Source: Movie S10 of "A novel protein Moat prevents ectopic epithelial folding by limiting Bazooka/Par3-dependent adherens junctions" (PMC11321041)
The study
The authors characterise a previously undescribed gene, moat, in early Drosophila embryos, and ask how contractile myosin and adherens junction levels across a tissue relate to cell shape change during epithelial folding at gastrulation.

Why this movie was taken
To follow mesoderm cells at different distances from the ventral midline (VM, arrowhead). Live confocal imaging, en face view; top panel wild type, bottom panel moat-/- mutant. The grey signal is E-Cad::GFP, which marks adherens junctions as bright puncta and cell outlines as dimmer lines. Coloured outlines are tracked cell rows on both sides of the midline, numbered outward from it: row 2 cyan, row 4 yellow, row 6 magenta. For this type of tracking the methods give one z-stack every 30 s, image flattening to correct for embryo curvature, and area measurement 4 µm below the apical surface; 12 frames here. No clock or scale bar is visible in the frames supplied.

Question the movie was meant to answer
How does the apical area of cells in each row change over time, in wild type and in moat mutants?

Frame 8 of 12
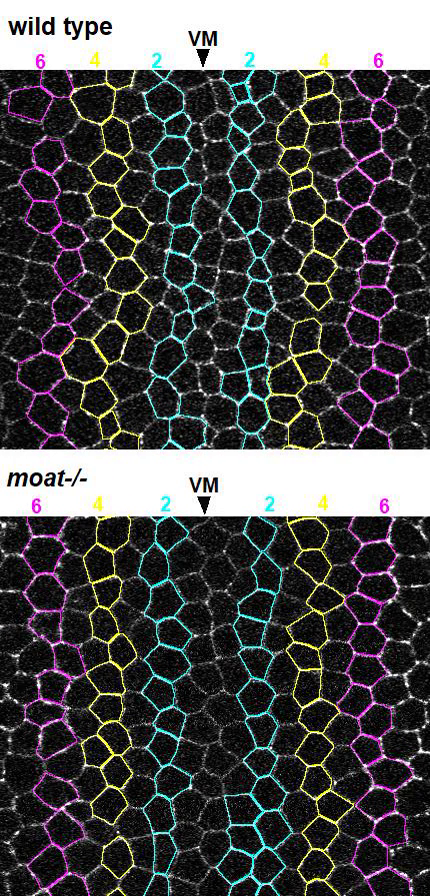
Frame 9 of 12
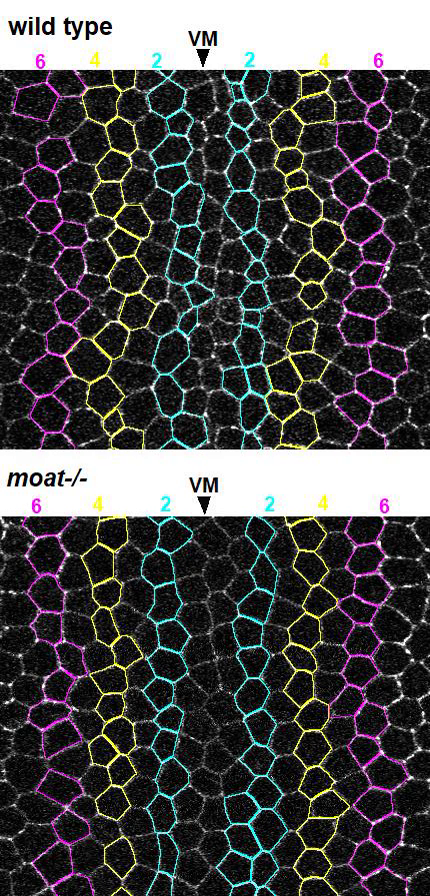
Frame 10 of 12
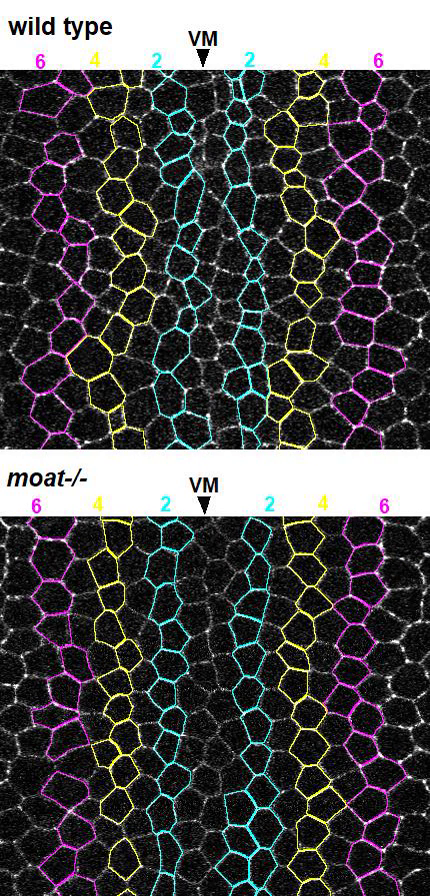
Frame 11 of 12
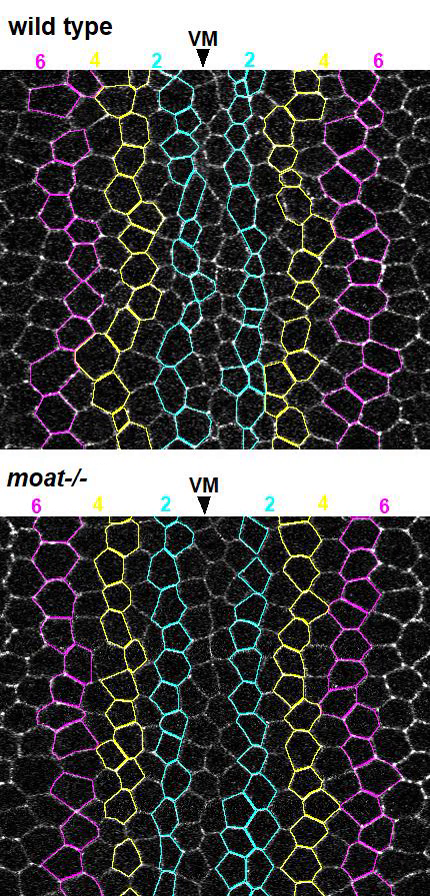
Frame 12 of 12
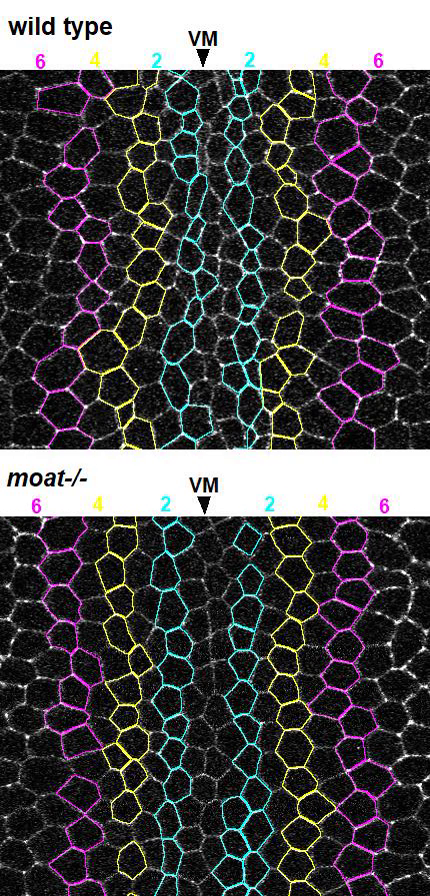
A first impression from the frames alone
The moat sheet converges almost as far as wild type, but row 6 does not stretch, so the compensating strain must lie elsewhere. Seen: in both embryos rows 2 and 4 lose similar area and the row 4 populations approach by a similar amount (about 25% in moat, 29% in wild type). Wild-type row 6 widens to about 1.18 of its starting area, while moat row 6 stays near or slightly below its start as it moves inward. Geometry: if the inner edge of row 6 moves in and the cell does not widen, its outer edge must move in nearly as far. Inference: in moat the stretching zone may sit further out, or strain may be spread thinly over many lateral cells. This could reflect wider contractility, a stiffer row 6, or a softer lateral sheet. It is therefore a shift in the position of the strain boundary, not only a shallower gradient.

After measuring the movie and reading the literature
Stretch zone shifts outward in moat mutant embryos
In one mutant fly embryo the sixth cell row from the midline is drawn inward about as far as in wild type but on average does not stretch, matching the source paper's published result that the change-over from shrinking to stretching cells lies about one row further out.

As the ventral furrow begins, cells near the midline shrink their apices and cells further out are stretched. The first reader saw that in the moat mutant the sheet converges about as far as in wild type but row 6 does not stretch, and inferred that the strain boundary lies further out.

What this movie cannot test comes first. Rows beyond 6 barely fit in the field, there is no myosin channel and no laser recoil, and there is one embryo of each genotype. Where the missing stretch goes, and why, is therefore not shown here.

The observation holds. Row 2 ends at 0.67 of its starting area in wild type and 0.69 in moat, and row 4 at 0.86 in both; row 6 ends at 1.21 against 0.96. Area grew in 16 of 19 wild-type row 6 cells but 9 of 22 in moat. Row 6 flanks approach by 17% and 19%. Its inner edge moves in equally, 31 and 33 px, while its outer edge moves 25.6 px in wild type and 31.6 px in moat.

Several results weaken the reading. Moat row 6 starts larger, and its final area and width do not differ from wild type (p=0.18 and 0.21). Allowing for starting size, moat cells still end smaller, by a factor of 0.87 (0.78-0.98). Changing the baseline frame lowers the wild-type gain to about 1.15 but does not remove the difference. The displacement peak is further out in moat only over the whole clip, not in the later windows. Row 5 in moat does not shrink by my rough measure, and row 7 is undecided with two or three cells per side.

The interpretation is partly supported, and the part that is supported is the paper's own conclusion. The text says the row that begins to expand shifts laterally in moat, citing this movie. Figure 7D and F plot rows 1 to 8 from these embryos, with moat rows 7-8 rising to about 1.1. Figure 7G gives 6 wild-type and 10 moat embryos, p=0.0044, although about two moat embryos fall in the wild-type range. The gradient is also shallower, so it is shift and flattening together. Figure 8 shows early convergence then stalling in the mutant. The cause, excess Baz-dependent junctions, is the authors' model; a passively stiffer row is not excluded.

The only leftover is the larger inward travel of the row 6 outer edge, in one embryo each. The finding is real, but already published in the source.

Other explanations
1. Baseline size: moat row 6 begins already wide, so it has less to gain. For: start differs (p=0.04 area, 0.02 width), final size does not (p=0.18, 0.21). Against: an adjusted difference remains, area 0.87 (0.78-0.98). About 0.15 as the main cause in this movie; it certainly inflates the effect.
2. Staging: moat begins converging earlier in the clip. Against: across 12 baseline pairings rows 2 and 4 stay similar while row 6 remains 1.14-1.21 against 0.95-0.99. About 0.07 as sole cause. Later stretch, after frame 12, is untested.
3. Row-numbering error by one row. Rows are named from the later furrow (Methods). Against: the paper's 10 embryos. About 0.05.
4. Shallower gradient, strain spread thinly, without a shift. For: Fig 7F is shallower, late displacement peaks coincide. Against: Fig 7G. About 0.1 alone; it likely accompanies the shift.
5. Passively stiffer row 6 rather than active constriction. Not separable by area or displacement; needs recoil and myosin. Compatible with the shift.
6. Flattening or edge distortion. Against: same processing for both panels in Methods, flanks agree. Under 0.05.

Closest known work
PMC11321041 (source, opened) is the nearest: same embryos, same result as a shift of the constrict-to-stretch row, with embryo-level statistics. Left as new: only the edge displacement of row 6 (31.6 against 25.6 px) in one embryo each.
PMC9081377 (opened by keyword): ectoderm flanking the mesoderm contributes mechanically to invagination; laser disruption in a different context, no moat.
Heer et al 2017 (wild-type gradient): only through the source paper's citation; searched, not found, not opened.
PMC4846315 and PMC5693868: search openings only, not opened; embryo-scale mechanics and Neur/Brd contractility control, different perturbations.

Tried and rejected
Filling coloured outlines lost many cells; replaced by watershed and tracking. Rows 7-8 in moat could not be settled. Inferring the outer edge from centroid and width was replaced by direct measurement. S11 dots as a convergence control: red-yellow separation at frame 6 is 82% of start in wild type and 64% in moat, at frame 11 19% and 31%. This fits early convergence then stalling, but dots are single cells of unknown row and stage, and moat jumps 283 to 258 px between frames 3 and 4, so it is not used as evidence.

